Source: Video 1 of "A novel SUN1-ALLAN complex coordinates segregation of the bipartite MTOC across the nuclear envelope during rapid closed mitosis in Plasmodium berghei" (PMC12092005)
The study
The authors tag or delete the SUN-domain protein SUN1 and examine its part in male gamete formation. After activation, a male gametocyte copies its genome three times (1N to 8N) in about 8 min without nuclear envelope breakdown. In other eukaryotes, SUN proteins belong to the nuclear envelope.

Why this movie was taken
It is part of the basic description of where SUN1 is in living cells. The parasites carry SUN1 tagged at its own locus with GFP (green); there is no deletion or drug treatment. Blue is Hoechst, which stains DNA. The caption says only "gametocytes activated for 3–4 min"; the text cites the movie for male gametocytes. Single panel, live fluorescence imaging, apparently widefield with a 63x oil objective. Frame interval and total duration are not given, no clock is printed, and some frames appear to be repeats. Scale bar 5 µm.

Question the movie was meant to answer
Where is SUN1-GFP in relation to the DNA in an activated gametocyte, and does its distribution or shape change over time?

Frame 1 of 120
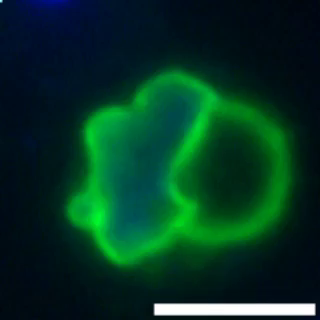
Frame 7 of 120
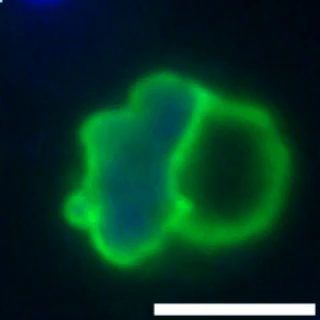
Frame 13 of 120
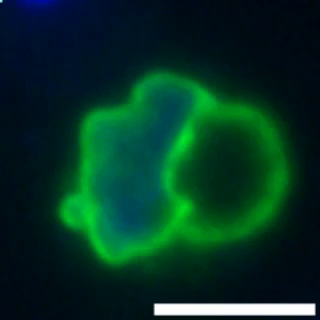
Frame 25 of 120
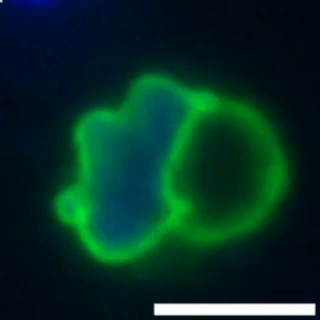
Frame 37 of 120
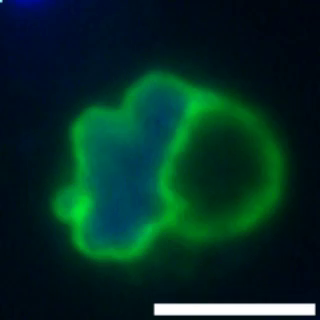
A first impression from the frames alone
A large SUN1-bounded loop without DNA has a much darker interior than the nucleus, so it may be a band or arching sheet and not a closed nuclear chamber. Seen: SUN1 outlines a compartment of a few micrometres, joined to the nucleus at two junctions in every frame, with almost no Hoechst inside. SUN1 haze covers the DNA compartment at nearly half the rim level, but the loop interior stays close to dark in the same images. Known: in widefield, a closed SUN1-lined shell adds out-of-focus haze from its roof and floor. Inference: the loop may lack SUN1 membrane directly above and below, as a strap, tube or ER/envelope sheet arching around cytoplasm or an organelle would. Otherwise it is much deeper than the nucleus, or the nuclear haze is partly a real internal SUN1 pool. The outer loop wall is also dimmer than the nuclear rim, which could contribute. Each option changes what 'SUN1 at the nuclear envelope' means here.

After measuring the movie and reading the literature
Dark loop beside malaria nucleus probably encloses cytoplasm
In the one living malaria parasite filmed, a SUN1-coated loop beside the nucleus is too dark inside, and its wall with the nucleus too weak, to fit a second sac fully and evenly coated with SUN1; it may be nuclear-envelope membrane around a pocket of cytoplasm, a shape seen in the authors' electron microscopy, but whether the pocket is open or roofed cannot be told.

Not testable here: this is one cell in one focal plane, without a cytoplasmic, nucleoplasmic, pore or ER marker. What fills the loop, whether it has a roof and which membrane forms it are inferred.

A male gametocyte of P. berghei replicates its DNA inside an intact nuclear envelope. In this cell SUN1-GFP outlines the DNA compartment and a DNA-free loop about 3 um across, attached at two points. The first reader asked whether the loop is a nuclear chamber or membrane arching around something else.

The observation holds. The 120 frames contain 20 distinct images. In 20 of 20 the loop interior is darker relative to its rim (0.253 +/- 0.024) than the nucleus is (0.435 +/- 0.024), at four display gammas. It is dim, not empty. Bleaching and Hoechst bleed-through do not explain it.

I simulated widefield images on the measured outlines. Two tests count against an evenly SUN1-lined closed chamber. In focus, such a loop should be 0.37-0.46 of its rim inside; 0.24-0.27 was measured in the three frames modelled. The wall shared with the nucleus should be 1.53-1.76 times the free nuclear rim; it is 0.99-1.13 in 20 of 20 images, as expected for one nuclear envelope. That suggests the cavity touches the outside of the envelope and is cytoplasm.

Measurements against the first reader's picture matter as much. A thin strap would be nearly black inside (0.02-0.11). A pocket with a sparse SUN1 roof fits about as well as an open one, so dimness does not show that the roof is missing. The loop-to-nucleus interior ratio by itself also fits a deep closed loop, and unknown display scaling could bring the interior ratio near closed-loop values. The shared wall is the stronger test.

The only other movie tags ALLAN; its one lobe is bright inside, as are lobes in some SUN1 stills. Dark loops are not general, and I claim nothing beyond this cell.

The source paper gives most of the answer. It cites this video for loops beyond the DNA and reports thin nuclear-envelope loops by SBF-SEM. Fig 2B shows a nuclear ribbon around cytoplasm, Fig 2C strap-like arms, and expansion microscopy a C-shaped nucleus around a cytoplasm-like pocket. Earlier SBF-SEM described contorted, protruding nuclei (PMC10719364). What remains is a photometric argument in one live cell.

Verdict: real, mostly explained by the source's own electron microscopy, modest interest. A z-stack with a soluble reporter would settle it.

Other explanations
A) Closed DNA-free chamber, complete even SUN1 lining: about 8%. For: smooth outline; point (c) above. Against: shared wall 1.07, not 1.53-1.76, in 20/20 images; interior too dark in focus. Greater depth alone does not rescue it. 
B) Closed sac with uneven SUN1: poor roof and floor, and no SUN1 on its nuclear side: about 20%. For: fits both measurements as well as the open pocket (roof x0.4). Against: needs two separate label deficits. Only a z-stack or a soluble marker could test it. 
C) Thin strap or band, the first reader's leading picture: under 5% as a low strap; a wall several micrometres tall remains allowed. 
D) ER or single-membrane sheet rather than a flattened nuclear arm: a sub-case, untested. Outer wall is 0.73x the nuclear rim with no detectable Hoechst, but a thin nuclear arm may also lack DNA. Membrane stacks lie beside the nucleus in wild-type TEM. 
E) Internal nuclear SUN1 pool: not needed, since closed shells already give 0.41-0.57 in focus; a small pool is not excluded. 
F) Display scaling, bleaching or bleed-through as the cause of the loop-nucleus difference: under 5%.

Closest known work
PMC12092005 (source; opened): nearest. Same cell type and protein, same video, thin NE loops beyond the DNA, EM of a ribbon around cytoplasm. Left as new: only the brightness and shared-wall argument in one live cell, and the larger size and earlier time of this loop. 
PMC10719364 (opened): SBF-SEM of P. berghei microgametocytes (n = 15), 'highly contorted 3D structure' with 'multiple protrusions'. Same kind of nuclear shape; fixed cells, no SUN1, no micrometre-scale arch around cytoplasm in the passages read. 
PMC11980560 (opened in part): P. falciparum SUN1/2 knockdown in blood stages; different stage, no such loop in the passages read. 
PMC9419145, PMC12306155, PMC6062611, PMC10629696: openings of abstracts only, not opened.

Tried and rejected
Hoechst bleed-through. Display gamma as cause of the ordering, although gamma does weaken the absolute comparison with the model. Unequal rim brightness (each interior normalised to its own rim). 'Loop is just deeper'. Thin strap. DNA in the outer wall as proof of a nuclear arm: none detected. Roofed pocket with sparse SUN1: tried and NOT rejected. Large focus error: offset 1 um predicts nuclear ratios of 0.9-1.4, against 0.39 measured, so the image is near mid-plane. Model limits: ideal optics, even label, smooth dome shapes, 8-bit compressed video with unknown scaling.

